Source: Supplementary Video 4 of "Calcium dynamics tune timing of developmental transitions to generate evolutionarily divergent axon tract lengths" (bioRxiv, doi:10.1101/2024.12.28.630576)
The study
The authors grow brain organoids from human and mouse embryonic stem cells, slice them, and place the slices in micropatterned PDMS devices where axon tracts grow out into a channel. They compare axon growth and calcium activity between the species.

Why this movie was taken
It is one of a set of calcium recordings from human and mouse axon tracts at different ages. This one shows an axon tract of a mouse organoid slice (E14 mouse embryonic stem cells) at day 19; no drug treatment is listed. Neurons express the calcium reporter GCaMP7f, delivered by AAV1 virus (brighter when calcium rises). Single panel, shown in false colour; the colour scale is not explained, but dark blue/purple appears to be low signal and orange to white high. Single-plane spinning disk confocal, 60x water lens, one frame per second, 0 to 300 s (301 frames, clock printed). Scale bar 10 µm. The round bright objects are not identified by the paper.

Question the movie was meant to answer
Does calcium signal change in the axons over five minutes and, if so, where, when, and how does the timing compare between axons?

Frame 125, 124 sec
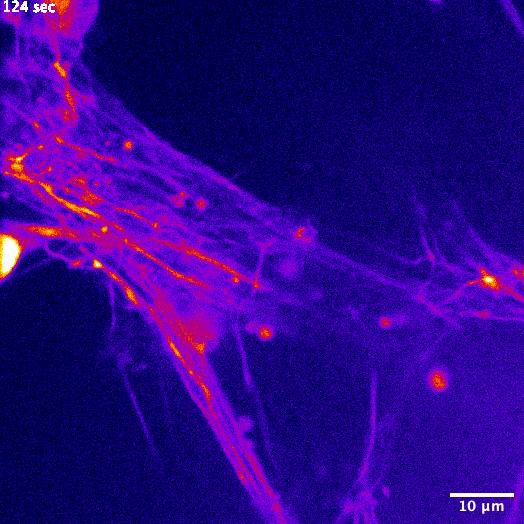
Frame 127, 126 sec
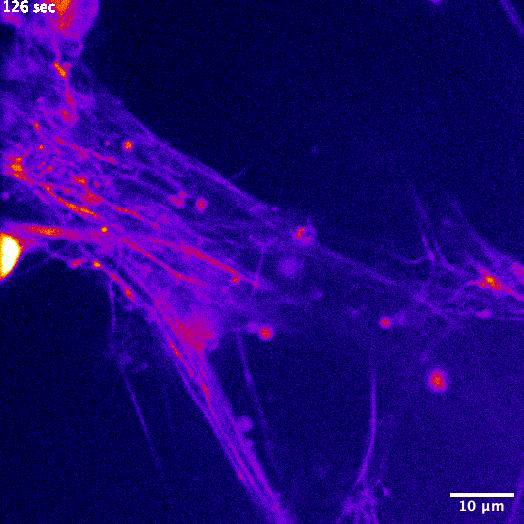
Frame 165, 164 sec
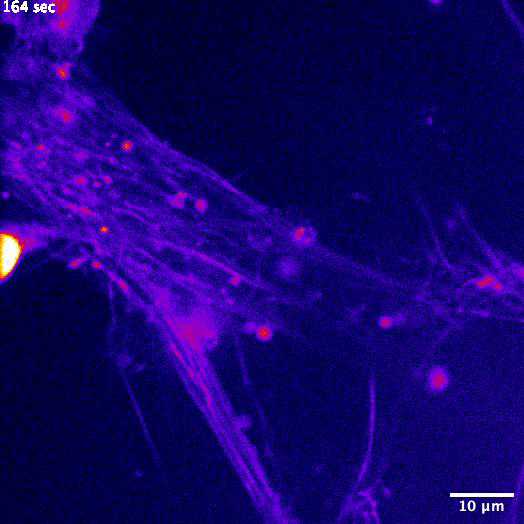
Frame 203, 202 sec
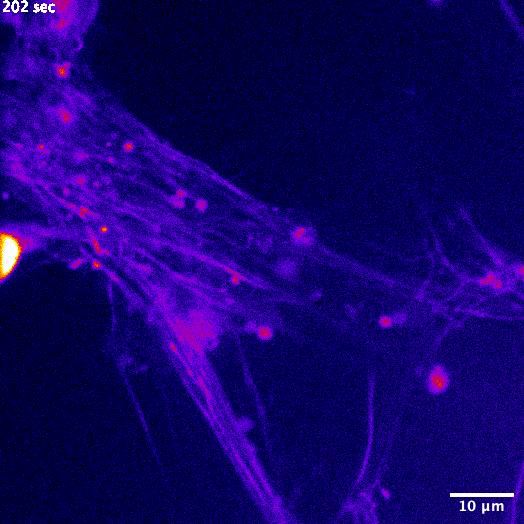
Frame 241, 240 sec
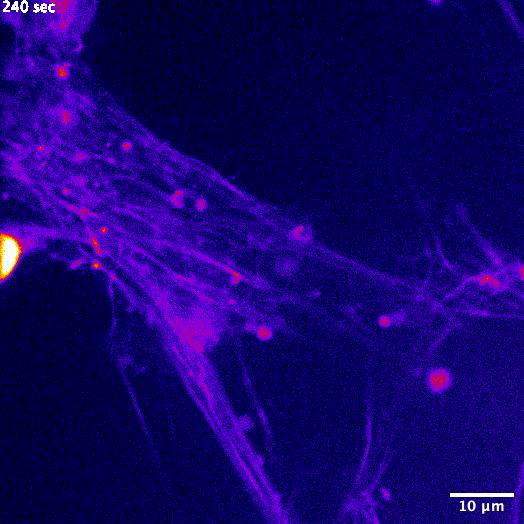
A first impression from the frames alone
Separate activity stops for about a minute after the first network burst. Seen: the process rises at about 13, 44, 69, 88-98 and 113 s, then stays at baseline from about 134 to 218 s. The patch is silent from 146 to 199 s, although its earlier gaps were at most 19 s. Both later become active again before the next population burst. Inference: the burst leaves neurons less excitable for far longer than the 4 s between volleys, and single neurons recover before the network can be recruited. Candidates include sodium-pump afterhyperpolarization, slow potassium currents or depleted excitatory drive.

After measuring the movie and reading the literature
Two axon sites go quiet after one burst
After a burst that lit up a whole mouse organoid nerve tract, two frequently active sites fell silent for roughly 50 and 80 seconds, but other axons still fired and one of the two sites fired again before going silent, so a single burst cannot show that it caused the silence.

The decisive test, averaging separate events over many mouse bursts, cannot be run: only one burst has follow-up, in one movie, at two sites.

An immature mouse organoid tract shows large bursts shared by almost every axon, and small events in single processes. The first reader proposed that the burst at 114-126 s switches off the small events for about a minute.

Seen: both named sites go quiet. The process beside the bright body decays to baseline by about 134 s and stays flat until about 217 s. The patch at the left edge has no event between 146 and 199 s. Noise is about 1 unit; events are 7-40 and about 26 units. Later events have full size and drift is at most 1.1 pixels, so an optical cause is unlikely. Every 30 s window empty at both sites lies in this interval.

The wider statement is wrong. The patch fired three clear times after the volleys (134, 143, 146 s). At 160 s another axon group and a crossing branch lit up, and at 194-198 s a lower-tract axon did. The silence belongs to two sites.

The cause is untested. Against random timing, the patch gap (p=0.23), the process bouts (p=0.20) and the joint gap (p=0.15) are unremarkable; only the process's single events stand out (p=0.0095). Against the patch's own rhythm its gap is rarer (p=0.03 with the gap included).

The human day 82 movie shows no full minute-long silence after three bursts. Counts of active tiles are lower early than later after two of the three, opposite after the third; event counts are also mixed. It also bursts again within about 20 s twice. Species and age differ. I withdraw my earlier use of human day 69 pauses: on inspection one site was empty background and the other was not a traced axon. No valid no-burst control remains.

I judge a burst-related drop at these two sites slightly more likely (0.5) than coincidence with slow active and quiet epochs (0.4). Firing at 134-146 s speaks against a current that is strongest straight after the burst. The axons active in the gap do not exclude an effect on some cells: a ~1 min sodium-pump hyperpolarisation confined to a subset is known in tadpole spinal cord, and network adaptation is established in cortical cultures at shorter times.

The figures and passages examined do not report or plot this. What remains new is small: a delayed, site-selective pause after one burst.

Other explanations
1. Independent slow alternation of active and quiet epochs that happened to follow the burst; about 0.4. FOR: process fires in bouts, 3 of 4 chance tests not significant; patch fires after the burst; other axons active. AGAINST: joint silence occurs only here; patch regularity. No valid no-burst control supports it: the human day 69 DMSO site proved to be empty background, and the human day 69 site (150 to 232 s gap) is a local bright spot between tracts, not a traced axon.
2. Optical artefact (focus, bleaching, display); about 0.05. AGAINST: full-size events return, drift <=1.1 px.
3. Other, including events hidden under the burst decay; about 0.05. Matters only to about 134 s.

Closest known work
Nearest: PMC3795681 (opened, passages): rat cortical cultures, network bursts separated by almost silent intervals, adaptation 2-8 s and a refractory period about four times that. Same: quiet after a network burst. Differs: network bursts, not separate events of single axons; about 8-32 s.
PMC4635428 (opened, passages): ~1 min sodium-pump hyperpolarisation in about 40% of non-dIN tadpole spinal neurons after swimming. Same duration and subset; differs in animal, circuit and direct voltage tests.
PMC9616794 (opened, passages): the same pump hyperpolarisation up to ~60 s, ouabain-blocked; reports related effects in mouse. No organoid axons.
PMC5808224 (opened, passages): adaptation model with quiet recovery, intervals up to minutes.
PMC13449929 (opened, passages): preterm human cortex less responsive when recently active; cites slow post-burst depression in embryonic spinal cord.
PMC1857824 (opened, passages): bursts and reduced activity in leech and rat cultures.
PMC8730529 (search abstract only): slow afterhyperpolarisation up to 30 s.
Left as new: only the site-selective, delayed pause in mouse organoid axons, from 1 burst.

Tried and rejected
Field-wide silence: rejected (events at 160-161 and 194-198 s). Long pauses in no-burst movies as a refuting control: withdrawn after inspection; DMSO site (27-241 s peaks) is empty background and the day 69 site is not a traced axon. Mouse day 15: factor analysis suggested a site quiet 140-213 s, but strips did not confirm it, so no usable no-burst mouse control. First pooled counts include floating debris; repeated with a tissue mask, which gives too few events for a rate test. First human counts distorted by decaying baseline; repeated. Focus, bleaching, spliced frames: not supported. Only 2 human tiles had at least 5 events, too few for a per-axon latency test.

